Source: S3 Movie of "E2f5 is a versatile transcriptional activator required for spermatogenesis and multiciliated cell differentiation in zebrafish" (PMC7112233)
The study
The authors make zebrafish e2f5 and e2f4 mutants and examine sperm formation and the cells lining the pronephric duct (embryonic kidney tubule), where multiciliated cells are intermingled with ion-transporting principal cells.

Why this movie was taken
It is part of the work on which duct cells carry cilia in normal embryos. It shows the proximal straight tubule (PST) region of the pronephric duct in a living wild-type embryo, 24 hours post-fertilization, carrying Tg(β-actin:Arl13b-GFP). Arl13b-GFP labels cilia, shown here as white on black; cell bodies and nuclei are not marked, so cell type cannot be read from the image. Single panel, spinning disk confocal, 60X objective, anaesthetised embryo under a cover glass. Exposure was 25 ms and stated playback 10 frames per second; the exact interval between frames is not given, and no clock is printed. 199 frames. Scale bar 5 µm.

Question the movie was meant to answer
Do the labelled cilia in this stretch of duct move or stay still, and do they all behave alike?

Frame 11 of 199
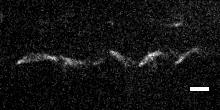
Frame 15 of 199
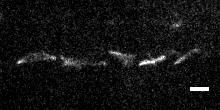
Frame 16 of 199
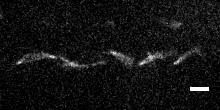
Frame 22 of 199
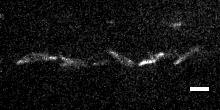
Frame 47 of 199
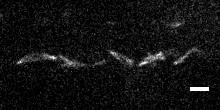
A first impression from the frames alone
A faint stationary cilium appears to cross a beating one without being displaced. Seen: short spurs recur at the same points above midshaft (68, 72, 106, 193) and below it (135, 172), and in line on both sides at 191, whatever the posture of the bright shaft. One smeared axoneme would not readily leave fixed spurs. Inference: a separate cilium about 4–5 µm long crosses the lumen and does not beat. It is not visibly swept aside, which suggests it lies at another depth, is stiff, or is held at both ends. A still cilium within the stroke of a motile one would be well placed to be mechanically stimulated, but that role is speculative.

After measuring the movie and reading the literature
A still cilium among beating kidney-duct cilia
In one movie of one living zebrafish embryo's kidney duct, a thin line carrying a cilium marker stays in place while a beating cilium sweeps across it, although the paper cites this movie as showing that every cilium there moves.

The identity of the structure could not be tested: there is no membrane or basal-body label, no z-stack and no second embryo. What follows rests on one line in one movie.

The first reader suspected that a faint fixed cilium lies across the brightest beating one. Averaging the 199 frames, or taking their 20th percentile or minimum, brings out a thin oblique line forming an X with the bright shaft, whereas the map of temporal change shows the shaft's fan. This was the reader's own test, and the line passes it.

The line does not follow the beat. The lower spur stays within about 0.3 pixel across shaft postures, and the upper within about 0.1 wherever the shaft does not cover it, while midshaft travels roughly 5 pixels; the spurs are present in at least 99% of frames. Copies of the line made to oscillate by 1 pixel came out wider (3.2-3.3 pixels) than the real one (2.7), so sideways beating above about 0.13-0.26 µm should have shown. Three results temper this. A 0.26-pixel shift with posture survives drift correction; frame-by-frame scatter is larger than in the static simulation, perhaps from the overlapping shaft; and variance alone did not separate static objects from the right-hand cilium. Motion along the optical axis is untested.

At about 0.75 µm wide and 4.4 µm long, the line is best read as a separate cilium that was not beating, about 65%. A static membrane feature is the main rival, though other outlines in the field are far dimmer. The stretch beneath the shaft is never uncovered, so two stubs remain possible. Depth, anchoring at both ends, the bearing cell and a sensory role are not shown.

The interest lies in the source text. It cites this movie for the statement that all cilia in this region were motile at 24 hours, in arguing that principal cells there have no cilia. The supporting in situ data compare a principal-cell marker only with motile-cilia genes and gmnc, so they would miss a non-motile cilium. The other figures viewed show none, and the other movies cannot test it.

Lone cilia on duct principal cells were seen by electron microscopy and thought motile; a review notes that the unciliated model conflicts with several reports; still and moving cilia mix in Kupffer's vesicle. I found no report of a still cilium in wild-type pronephros. It is one apparent exception to a published absolute, and could be a young cilium yet to start beating.

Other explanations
1. Static Arl13b-GFP-positive membrane feature such as a junction, apical fold or thin bridge (about 18%). For: faint static outlines exist in the strongly stretched mean. Against: they are only a few grey levels above background, whereas the line is 40-60 above it and joins no visible network.
2. Two short unrelated stubs on opposite sides (about 10%). For: rows 59-62 cannot be resolved. Against: aligned, similar width and brightness.
3. A motile cilium beating along the optical axis, or with tiny amplitude (about 5%). For: residual shift and scatter; motion along z is not tested by width. Against: sideways beating above 0.5-1 px would broaden the line.
4. Side branch or stroke extreme of the bright cilium (under 2%). Spurs do not follow posture beyond 0.3 px.
5. Noise, drift, repeated frames or compression (under 1%): a check. Smallest frame difference 12.1 against a mean of 13.2; persists in 20/20 blocks.

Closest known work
Nearest: PMC1781496 (opened): EM of 36 hpf distal duct shows a single primary cilium on principal cells, 9+2 and so suggested motile. Same: lone cilia beside tufts. Differs: fixed, distal, thought motile. Left as new: one cilium-like line seen live not to beat, in wild-type PST at 24 hpf.
PMC9844391 (opened): review; transporter cells bear one cilium, the unciliated model is counter to several reports, and some transporter cells 'may not have motile cilia'. No live evidence in the passages read.
PMC3771994 (opened): same Arl13b-GFP line, live pronephros; controls beat regularly, reduced motility in morphants. Its movies were not viewed, so a still cilium in its controls is not excluded.
PMC9270974 (opened): at 25 hpf, daw1 mutant pronephric cilia beat slowly, recovering by 34 hpf; motility matures with time.
PMC5608511 (opened): motile and immotile Arl13b-GFP cilia coexist in zebrafish Kupffer's vesicle; different organ.
PMC9364149 (opened): cilia reporter; no pronephric motility in passages read.
Searches 14-17, 22-24, 32, 38: no report of a still cilium in wild-type pronephros.

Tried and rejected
Side branch or stroke extreme: rejected by posture binning. Variance as proof of stillness: set aside, because the right cilium (7.2) scores like static objects; an earlier smoothed version gave the spurs higher values (2.6 and 4.6 against 1.9-2.3), probably from the sweeping shaft's edge. Replaced by the injected-motion width test. Drift as sole cause of the lower spur's posture trend: not established; 0.26 px remains after correction. Continuity through the crossing: unresolved. Shaft hooking on the line: no evidence. A second Y at (60-75,55-66) and a spot at (66,71), and a narrow small cilium near x=100, were not counted as still. Beat rate: no dominant peak (strongest 6% of power).

